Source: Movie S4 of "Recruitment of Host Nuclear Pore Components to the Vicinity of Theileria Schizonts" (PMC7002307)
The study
The authors use electron microscopy, immunofluorescence and live imaging to examine the interface between the schizont of Theileria annulata, a parasite that lives free in the cytoplasm of bovine leukocytes and transforms them, and its host cell. They ask how host nuclear pore and nuclear transport proteins are distributed in infected cells.

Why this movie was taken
To follow one transport protein, the small GTPase Ran, in living cells. T. annulata-infected bovine macrophages express GFP-Ran (green) and CLASP1 1256–1538-mCherry (red), a fragment used to label the parasite surface. Green brightness differs between cells. Single merged panel, time-lapse fluorescence. The printed clock runs from 00:00 to 13:55, apparently hours:minutes; over 168 frames this is about 5 min per frame, although the caption says one image every 10 min, so the interval is uncertain. Scale bar 10 µm.

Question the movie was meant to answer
Where is GFP-Ran in infected cells, relative to the host nucleus and the schizont, and does its distribution change or stay the same over time, including if a cell divides?

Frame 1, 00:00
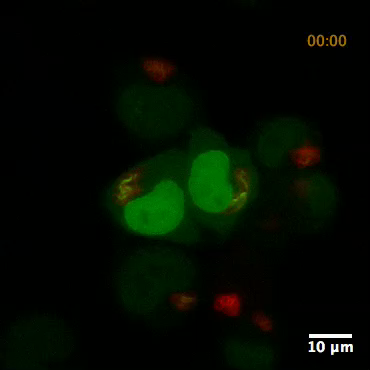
The two brightly expressing macrophages are in interphase and keep most of their GFP-Ran in the nucleus, against a weaker cytoplasmic pool. This is the usual steady state of Ran: in animal cells NTF2 carries Ran-GDP in through the nuclear pores, chromatin-bound RCC1 loads it with GTP, and RanGAP triggers hydrolysis once Ran leaves with export cargo. The smooth nuclear edges suggest intact envelopes, and the small darker areas inside are probably nucleoli.

Each of these cells also carries a schizont, a multinucleate parasite lying directly in the cytoplasm without a vacuole. CLASP1 1256–1538-mCherry marks its surface, and it sits close beside the nucleus, in one cell curving along its flank. GFP-Ran is concentrated there too, in thin, winding strands brighter than the surrounding cytoplasm. A merged image cannot say whether Ran is on the parasite surface, in host membranes against it or inside it. Bleed-through from mCherry is an unlikely explanation, since the most strongly labelled schizont nearby shows almost no GFP signal.

Dimmer neighbours probably just express less GFP-Ran. Several of them also hold Ran at the schizont, about two to four times brighter at its peaks than the cytoplasm around it, so the association does not need strong expression. The movie now tests whether this parasite-associated pool persists, and what happens to both pools if a host's envelope breaks down in mitosis, when schizonts are known to engage the spindle.

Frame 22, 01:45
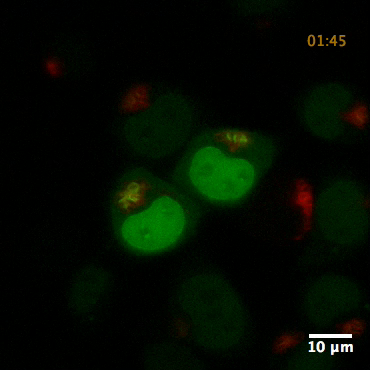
Both bright macrophages stay in interphase and continue importing Ran: the nucleus stays about three times brighter than the cytoplasm, and no envelope breaks down. The parasite-associated pool persists as well, although the host cells crawl and change shape around it. In the right-hand cell, which lengthens and then rounds up again, the schizont goes from curving along the nuclear flank to a compact mass facing a dent in the nucleus, and schizont and dent then swing together by roughly 80 degrees round the cell. Microtubule pull or crowding at the centrosome might place it there, but neither is labelled.

The GFP-Ran strands travel with each schizont and rearrange into new bends and loops between images. A small soluble protein would diffuse away within seconds, so binding sites, probably with exchanging Ran, must maintain this pool. Host pore-containing membranes (annulate lamellae) are one candidate, though Ran inside the parasite remains possible.

The intensely mCherry-labelled schizont stretches into a tapered form, still without strands, probably because its host expresses little GFP-Ran.

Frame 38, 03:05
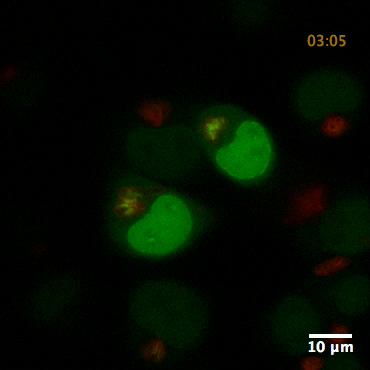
Both bright macrophages remain in interphase, with Ran still concentrated behind intact nuclear envelopes. The right-hand cell migrates away from its partner and becomes more oval. As it goes, its nucleus and schizont swing round together by about 80 degrees, fairly steadily between 02:00 and 02:45, so the parasite still faces the nuclear dent. That shared turn favours a mechanical link, probably through the centrosome and its microtubules, over chance crowding, though rotation of the whole cell would look the same.

The parasite-associated Ran turns with the schizont, condensing from separate strands into a compact knot, while the left-hand cell keeps its strands in a parasite that barely moves. Part of this change may be the optical slice cutting the schizont differently.

At 03:05 part of the right-hand nuclear edge looks slightly brighter than the interior. Ran binds RanBP2 at nuclear pores in other cells, so this may be a pore-bound pool, but the difference is small and shows in one image. Similar pore-type binding sites could hold Ran at the parasite, but no nucleoporin is labelled here.

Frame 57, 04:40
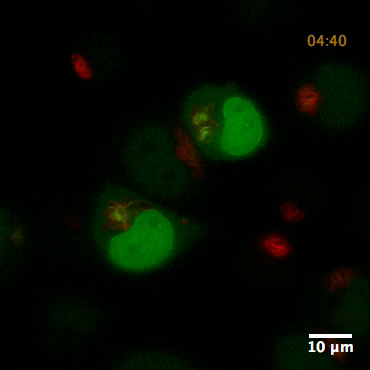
Both bright macrophages are still in interphase and keep importing Ran, with nuclear edges smooth and the nuclear-cytoplasmic contrast maintained. In the right-hand cell, the schizont stretches along the nuclear flank around 04:10-04:25, then lies as two clusters when the host rounds up by 04:40. Its GFP-Ran knot opens and regroups with it, so the earlier condensation was reversible. Rounding can precede mitosis, but the intact nucleus gives no sign of that yet.

The left-hand nucleus turns by about 40 degrees until about 03:50 and has turned fully back by 04:40, and its dent keeps facing the schizont. This reversal again fits a mechanical link, though whole-cell rotation remains possible. In the dim cell between them, the schizont also moves round to another side of the nucleus.

In the left-hand cell, thin mCherry-labelled extensions along the nucleus carry little detectable Ran compared with the main parasite body. Ran-binding sites are therefore probably local rather than spread evenly over the schizont surface. The right-hand nuclear rim is no longer clear at 04:40, so the case for a pore-bound pool stays weak.

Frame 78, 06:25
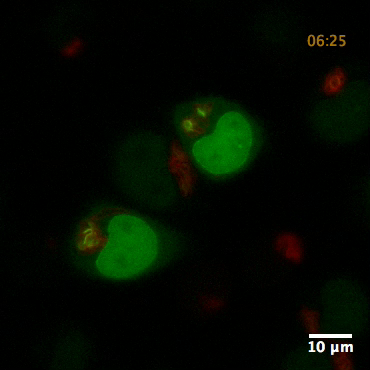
Neither bright macrophage enters mitosis: both keep importing Ran behind intact envelopes. The right-hand cell's earlier rounding was therefore part of its crawling and shape change; it puts out small protrusions by 05:00, then alternates between rounder and tapered forms. Its nucleus deepens its dent by 06:10, still facing the schizont.

Parasite-associated Ran persists, now in better-defined sites. In the right-hand cell it gathers into two foci, crescents at 06:10, then a small ring and a bar at 06:25. In the left-hand cell, short, nearly parallel bars around 05:30 become loops by 06:25. mCherry lies around many of these strands, so Ran may occupy membrane-lined clefts between parasite lobes, or the parasite itself; plane changes could also alter the pattern. The dim host's schizont carries similar but much fainter Ran strands around 05:10-05:30, as expected if it has the same binding sites and less GFP-Ran.

The right-hand nuclear edge is no brighter than the interior at 06:25, so the pore-bound idea gains no support here. A bright intranuclear speck, recurring from 05:15, might be an envelope fold.

Two strongly mCherry-labelled schizonts meet and separate; without visible hosts, division cannot be inferred.

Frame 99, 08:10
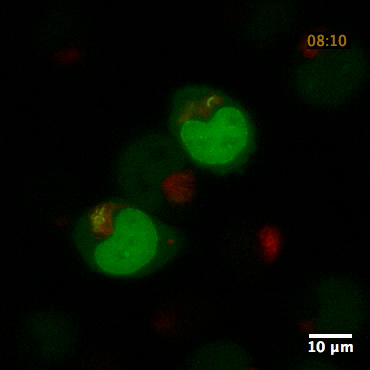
Both bright macrophages remain in interphase, importing Ran behind intact envelopes. In the left-hand cell, the schizont and nuclear dent swing round together, mostly between 07:00 and 07:35, then partly return by 08:10. The host's tapered end keeps pointing the same way, so whole-cell rotation no longer explains this shared turn well. A mechanical link between parasite and nucleus, perhaps through centrosomal microtubules, is more likely, although close packing could also make them turn together.

The left-hand parasite keeps its Ran throughout, as loops at 07:35 and finer strands at 08:10. In the right-hand cell, Ran blurs at 06:40, reappears as foci and a bar, blurs again at 07:50, then forms a hook. These reversals probably reflect tilting or movement through the optical plane more than repeated loss and rebinding.

The dim host's schizont contracts from elongated to rounded and keeps faint Ran strands as it does so, with no obvious gain. Compaction therefore neither creates nor abolishes the Ran pool; the faintness probably reflects low GFP-Ran expression.

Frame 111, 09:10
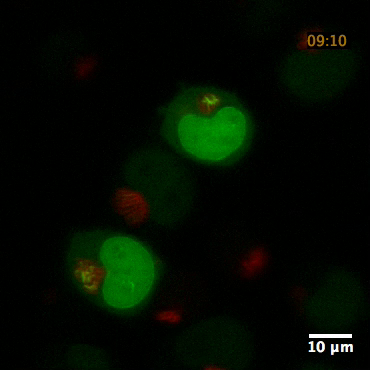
Both bright macrophages remain in interphase, with Ran still imported behind intact envelopes. In the left-hand cell, the schizont swings around the cell mostly by 08:30, and the nuclear dent follows. In the right-hand cell, parasite and dent turn one way until about 08:40, then swing back by 09:10. Paired turning in both hosts strengthens the case for mechanical coupling, though close packing still cannot be excluded. The dim cell's schizont also travels part-way round its nucleus.

Parasite-associated Ran persists through these movements: the left-hand schizont keeps its bars and loops as its thin extension along the nucleus disappears from view, and the right-hand parasite ends with one branched focus. The dim host's schizont shows nearly parallel mCherry stripes, probably surface folds or lobes, and a few faint Ran stripes run with them at 09:10. The similar spacing of Ran bars in the left-hand parasite hints that Ran may follow such folds.

In the left-hand nucleus, a Ran-bright hook becomes a curved line at 09:00-09:10, plausibly an envelope infolding carrying pores, though no envelope marker confirms this.

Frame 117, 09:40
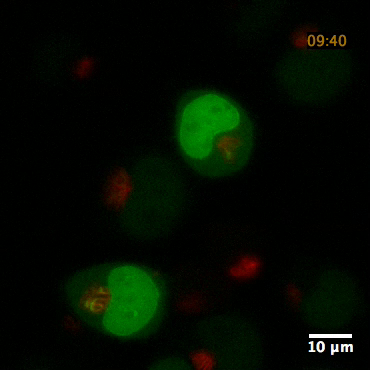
Both bright macrophages stay in interphase and keep importing Ran behind intact envelopes. In the right-hand cell, the schizont and nuclear dent sweep together through more than a third of a turn, all in one direction. They remain paired throughout, which again fits mechanical coupling, but this host is nearly round, so whole-cell rotation could also explain it. The left-hand pair changes orientation much less while its host tapers beyond the parasite.

Ran keeps its association with both schizonts. In the left-hand parasite, nearly parallel Ran bars alternate with mCherry-rich lines around 09:25-09:30, then give way to curved loops by 09:40. This alternation supports Ran sitting between or beneath surface folds, though not which side of the parasite membrane it occupies. The right-hand parasite's branched focus weakens to faint patches as it turns, probably through tilt or focus, although some release of Ran is possible.

A small mCherry spot on the far side of the left-hand nucleus carries no obvious Ran; it may be a parasite extension.

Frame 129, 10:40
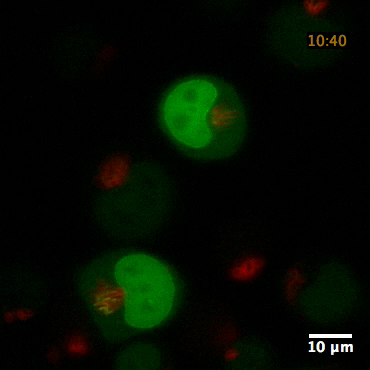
Both bright macrophages remain in interphase, importing Ran behind intact envelopes. In the right-hand cell, the schizont and nuclear dent keep turning the same way until about 09:50, waver until about 10:10, then swing back past their starting orientation by 10:20 and on to 10:40. The paired reversal again fits mechanical coupling, though this host is nearly round, so whole-cell rotation remains possible.

The right-hand parasite's Ran recovers from faint patches to a distinct bent bar by 10:10, so the weakening at 09:40 was not lasting loss. By 10:40 it is faint again beside a fan of mCherry-marked lines spreading away from the dent. These are probably surface folds; their convergence might reflect an anchor near the centrosome, which is unlabelled.

The left-hand schizont keeps abundant Ran, changing from compact loops to wavy, nearly parallel strands as its host becomes less tapered. This pool thus outlasts repeated remodelling without any mitotic release of nuclear Ran. Neither nucleus shows a Ran-bright rim, so a pore-bound pool at the envelope is not detectable here against the bright interior.

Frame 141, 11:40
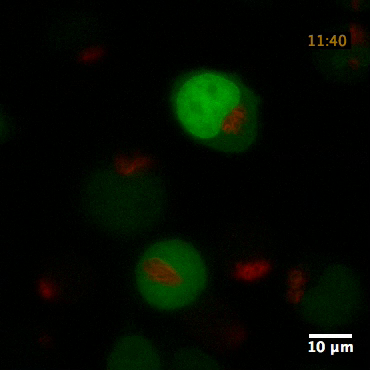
The left-hand macrophage enters mitosis. By 11:25 it has rounded up while its shrunken nucleus still holds Ran; by 11:30 the nuclear edge and nucleolar shadows are gone, and Ran fills the cell, almost evenly by 11:40. Once the envelope opens, the import gradient collapses and Ran mixes freely.

The schizont leaves its place at the nuclear dent and becomes an elongated body with lengthwise mCherry lines, moving farther into the cell by 11:40. It is probably being aligned by spindle microtubules, though neither spindle nor chromosomes are labelled.

The parasite loses its Ran before the nucleus does. Its strands thin to a couple of bars at 11:20 and are gone at 11:25, when the cytosol is still dim, so bright cytosol is not masking them. From 11:30 the schizont is a dark body, about one third dimmer than the cytosol, which argues against a large Ran pool inside it. Annulate lamellae disassemble almost together with nuclear pores at mitotic onset in other cells (PMC4671610), so this favours host pore-type membranes. The right-hand schizont keeps bars until 11:35 but shows none at 11:40, while its host's nucleus is still Ran-rich; that host may be in prophase, though focus has hidden its strands before. Strands reappearing after division would strengthen the case.

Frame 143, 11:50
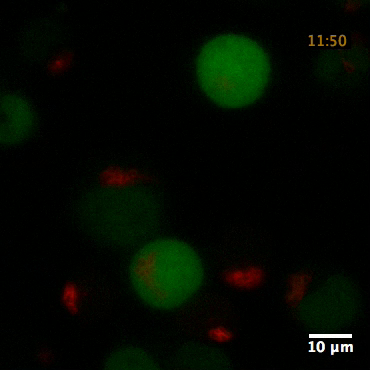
The right-hand macrophage now follows its partner into mitosis. Its nucleus is sharply bounded at 11:40. By 11:45 the cell has rounded up, and Ran has flooded the cytoplasm, leaving only a slightly brighter, blurred nuclear region with a faint nucleolar shadow. By 11:50 Ran is nearly even. The middle stage probably catches the envelope just as it becomes leaky, and diffusion then erases the rest of the gradient.

The schizont loses its nuclear dent and fades to a faint patch, most likely by leaving the focal plane, and shows no Ran strands. Envelope opening within minutes of 11:40 means that this host was probably already in prophase then, so its strands went missing before cytosolic Ran could mask them. The left-hand cell showed the same order, which makes early mitotic release more likely than a change of focus in either one.

The left-hand schizont turns as a lined, elongated body, then becomes a longer, more irregular one along one side of the cell, still without visible Ran enrichment. Spindle microtubules may be moving it, but no sister separation is visible.

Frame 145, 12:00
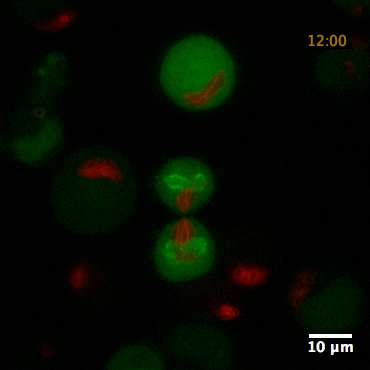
The left-hand macrophage divides and shares its schizont between both daughters. At 11:55 the parasite spans the narrowing between two lobes of the host; by 12:00 each daughter holds a lined, tapered piece pointing at the furrow. In other infected cells the schizont binds central spindle microtubules and its middle section is caught in the midbody and cut with the host (PMC2946958), which fits here, though a thin bridge could remain.

The daughters are rebuilding their nuclei. Ran now outlines two lobes on either side of the schizont in each cell, most sharply in the upper one, while the cytoplasm remains bright. Rims this strong before much nuclear filling suggest Ran binding at reforming envelopes and pores, where chromatin-generated Ran-GTP is known to drive assembly. No Ran strands have returned at the parasite.

The right-hand cell remains mitotic, with Ran diffuse. Its schizont, ring-like at 11:55, becomes a bent band near the cortex. Now in focus, it is dimmer for Ran than the cytosol, like its partner's, strengthening the case against a large Ran pool inside the parasite. The dim neighbour enters mitosis too: by 12:00 it is round, with Ran spread evenly and its schizont dark for Ran.

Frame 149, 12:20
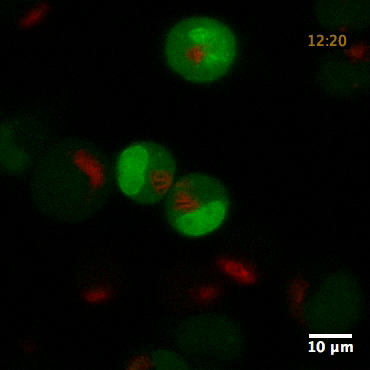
The left-hand macrophage's daughters rebuild their nuclei and restart import. Ran outlines separate lobes at 12:00, begins filling them in one daughter at 12:05, and by 12:20 packs a single, smooth kidney-shaped nucleus in each while the cytoplasm dims. Sealed envelopes, working pores and chromatin-bound RCC1 would restore the gradient this way.

Each inherited schizont piece stays on the furrow side and shortens into a compact, striped body, probably as spindle microtubules disassemble. Ran strands have not returned there, and the pieces are still dimmer for Ran than the cytosol, although nuclear import has resumed. A few small Ran specks are visible in one daughter's cytoplasm by 12:15. If host pore-type membranes hold the parasite pool, they gather there more slowly than the nuclear envelope re-forms.

The right-hand macrophage exits mitosis too: Ran rims appear by 12:15 and begin filling at 12:20, about 30 minutes after envelope opening by the clock, much as in its partner. No furrow shows, but its schizont shrinks to a round profile with nuclear lobes around it, suggesting an end-on view of division along the optical axis. Failed cytokinesis remains possible.

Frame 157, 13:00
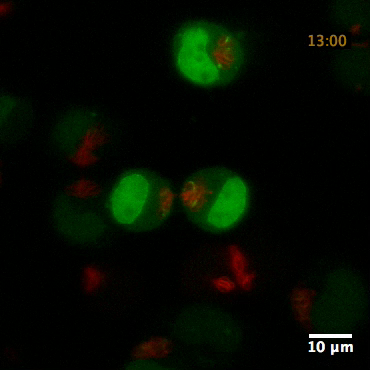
Ran returns to the schizonts after division. By 12:25 the two daughters and the right-hand cell, already importing Ran, show many small Ran specks in the cytoplasm, some near the parasite. By 12:40-12:45 strands and loops of Ran lie along mCherry-marked folds in both daughters, and they are stronger still at 13:00, when few specks remain elsewhere. This is roughly 25-40 minutes after nuclear refilling began, by the clock. Loss in mitosis and slow return fit host pore-type membranes that re-form and gather at the parasite; the specks may be their precursors, though no nucleoporin is labelled. The daughters draw apart, their schizont pieces tapering toward each other, and at 13:00 a thin mCherry thread still crosses the gap, so they are probably joined by an uncut bridge.

The right-hand cell completes one indented nucleus facing its schizont, with Ran foci there by 12:45. A blurred Ran-containing body beside it at 12:40 could be a sister out of focus, modestly favouring division over failed cytokinesis.

The dim neighbour divides too: its schizont elongates by 12:25, two hosts with re-forming, Ran-bright nuclei are visible by 12:30, and each clearly holds a piece by 12:45.

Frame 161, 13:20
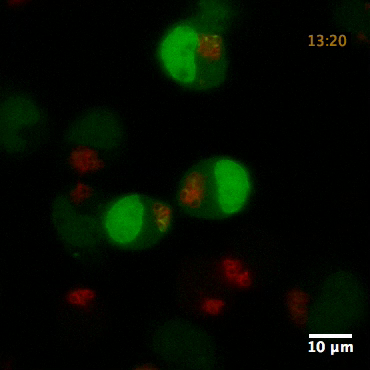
The infected daughters continue rebuilding the parasite-associated Ran pool while keeping Ran concentrated in their nuclei. By 13:10 both inherited schizonts carry distinct Ran bars. At 13:20 one has a branched strand, while its sister's strands are fainter, perhaps because of focus. In several images, Ran runs along the edges of mCherry-outlined lobes rather than filling them. This favours host membranes in surface clefts, probably holding pore-type binding sites, although resolution cannot settle the side.

The sisters have not clearly completed their separation. At 13:10 a thin mCherry thread spans the gap of about 2 µm between their pointed schizonts, which fits a parasite strand held in the cytokinetic bridge. By 13:20 the cells have moved out of line, the tips have blunted and no thread is detectable. The bridge may have been cut, or it may simply have left the focal plane; one image cannot tell these apart.

Beside the right-hand cell, a second Ran-containing body emerges by 13:10 and at 13:15 shows cytoplasmic specks and a small Ran-lined schizont piece. It is probably the hidden sister, making failed cytokinesis less likely. The dim daughters' schizonts also compact.

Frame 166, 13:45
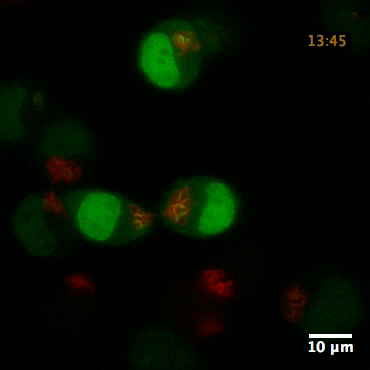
The daughters are still tethered, probably by a late cytokinetic bridge, so the blunting at 13:20 did not mark a lasting break. From 13:30 their schizonts taper toward each other again, and faint mCherry crosses the gap while both host cells narrow toward it. The parasite tips are probably anchored in, or still continuous through, an unsevered bridge. The dim daughters' schizonts also point at each other by 13:45, so a long-lived tether may not be peculiar to one pair. Nothing here shows that the parasite delays the cut: in earlier work its middle section sat in the midbody without disturbing abscission (PMC2946958).

The parasite-associated Ran pool is now well rebuilt. One daughter carries a branching network of Ran strands at 13:30 and again at 13:45, and its sister carries short bars; both nuclei stay Ran-rich. A Ran focus at the edge of the sister's schizont, most distinct at 13:40, has little mCherry over it, which slightly favours a host-side structure.

The third bright cell's schizont regains bars and then a branched strand as it moves round with the nuclear dent. A faint Ran-bearing parasite profile beside another dim host again suggests that the association does not require strong GFP-Ran expression.

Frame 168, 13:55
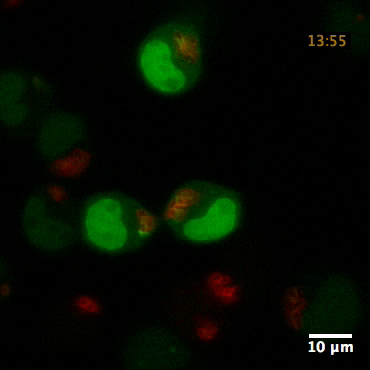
The daughters are settling into interphase, with parasite and nucleus paired again. The nuclei of both remake a dent facing the schizont: one bends progressively into a deep kidney shape as its parasite elongates beside it, while the other changes from nearly straight-edged to indented. The third bright nucleus deepens its dent too. Coupling through the centrosome or close packing could produce this.

The parasite tips still reach toward each other at 13:50 but have blunted by 13:55. Faint mCherry still crosses the gap then and both host cells remain narrowed toward it, so the tether probably persists nearly two hours after furrowing.

Ran strands look blurrier but stay with all three schizonts. One daughter's schizont carries a bright Ran focus at its edge with little mCherry, again favouring a host-side structure. Overall, Ran has a nuclear pool and a parasite-associated pool: both disperse in mitosis, the parasite pool first, and both return afterwards, the parasite pool more slowly. That fits host pore-type membranes, which remain unproven here.

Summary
The infected macrophages keep Ran in two pools. Nuclear import and chromatin-bound RCC1 are known to maintain the nuclear one; local binding sites probably hold the other, as strands and loops at the schizont, faintly visible in dim hosts too. Both persist through interphase from 00:00 to about 11:15, while the schizont remodels and repeatedly turns together with the nuclear dent.

The left-hand host rounds up at 11:25 and its envelope opens by 11:30; its partner's opens by 11:45. In each, the parasite strands disappear one image before nuclear Ran spreads (11:25 and 11:40), and the mitotic schizont is then dimmer for Ran than the cytosol. The left-hand schizont elongates, spans the closing furrow at 11:55 and is shared between the daughters by 12:00, probably by spindle microtubules. Ran marks the reforming nuclear lobes at 12:00 and fills both daughter nuclei by 12:20, when the schizonts still lack clear strands. Cytoplasmic specks appear from about 12:15 and strands by 12:40-12:45, lasting to 13:55. The right-hand cell follows the same sequence, though its division is seen only indirectly. A dim neighbour also divides, by 12:30.

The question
GFP-Ran is mainly in the host nucleus, about threefold above the cytoplasm, and enriched in strands at the schizont (00:00, 06:25, 10:40). This pattern is stable in interphase, although strand visibility varies with focus. In mitosis it changes: Ran leaves the parasite (11:25, 11:40), becomes diffuse (11:40, 11:50), refills the nuclei first (12:20), then returns to the parasite (12:40-13:55). The movie answers clearly for the nuclear pool and for enrichment at the parasite, and fairly well for mitotic release, since strands go before the cytosol could mask them; few cells were followed and focus shifts. The dark mitotic schizont argues against a large pool inside the parasite, but the movie cannot resolve Ran on its surface from Ran in membranes beside it, or show what binds it. Durations double if images were 10 minutes apart.

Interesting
1. Ran leaves the schizont just before the nucleus releases it and returns after nuclear refilling, often along mCherry-marked folds. Host annulate lamellae are described close to the Theileria schizont and between its lobes, dispersing in mitosis and re-forming after cytokinesis (PMC8096294), which matches. The late return is fairly certain, the early loss rests on two cells, and the cause is not shown here. Test: image a tagged nucleoporin with Ran through mitosis at shorter intervals, and measure Ran exchange by photobleaching.

2. The schizont and nuclear dent turn together, even when the left-hand host's tapered end holds its direction (07:00-08:10), and through more than half a turn in the right-hand host (09:10-09:50). A centrosomal microtubule link is plausible; I am confident of the pairing, moderately of a link. Test: label centrosomes and microtubules, then depolymerise microtubules or disrupt nuclear LINC complexes.

3. A faint mCherry thread joins the daughters' schizonts on and off until 13:55, nearly two hours after furrowing. The parasite is known to pass through the midbody without disturbing abscission (PMC2946958), so this is probably a normal bridge with parasite inside; whether it lasts longer than usual is untested, since no uninfected control is shown. I am fairly confident of the thread, not of what it means. Test: label midbody and ESCRT-III, and compare abscission times with uninfected or parasite-cleared cells.

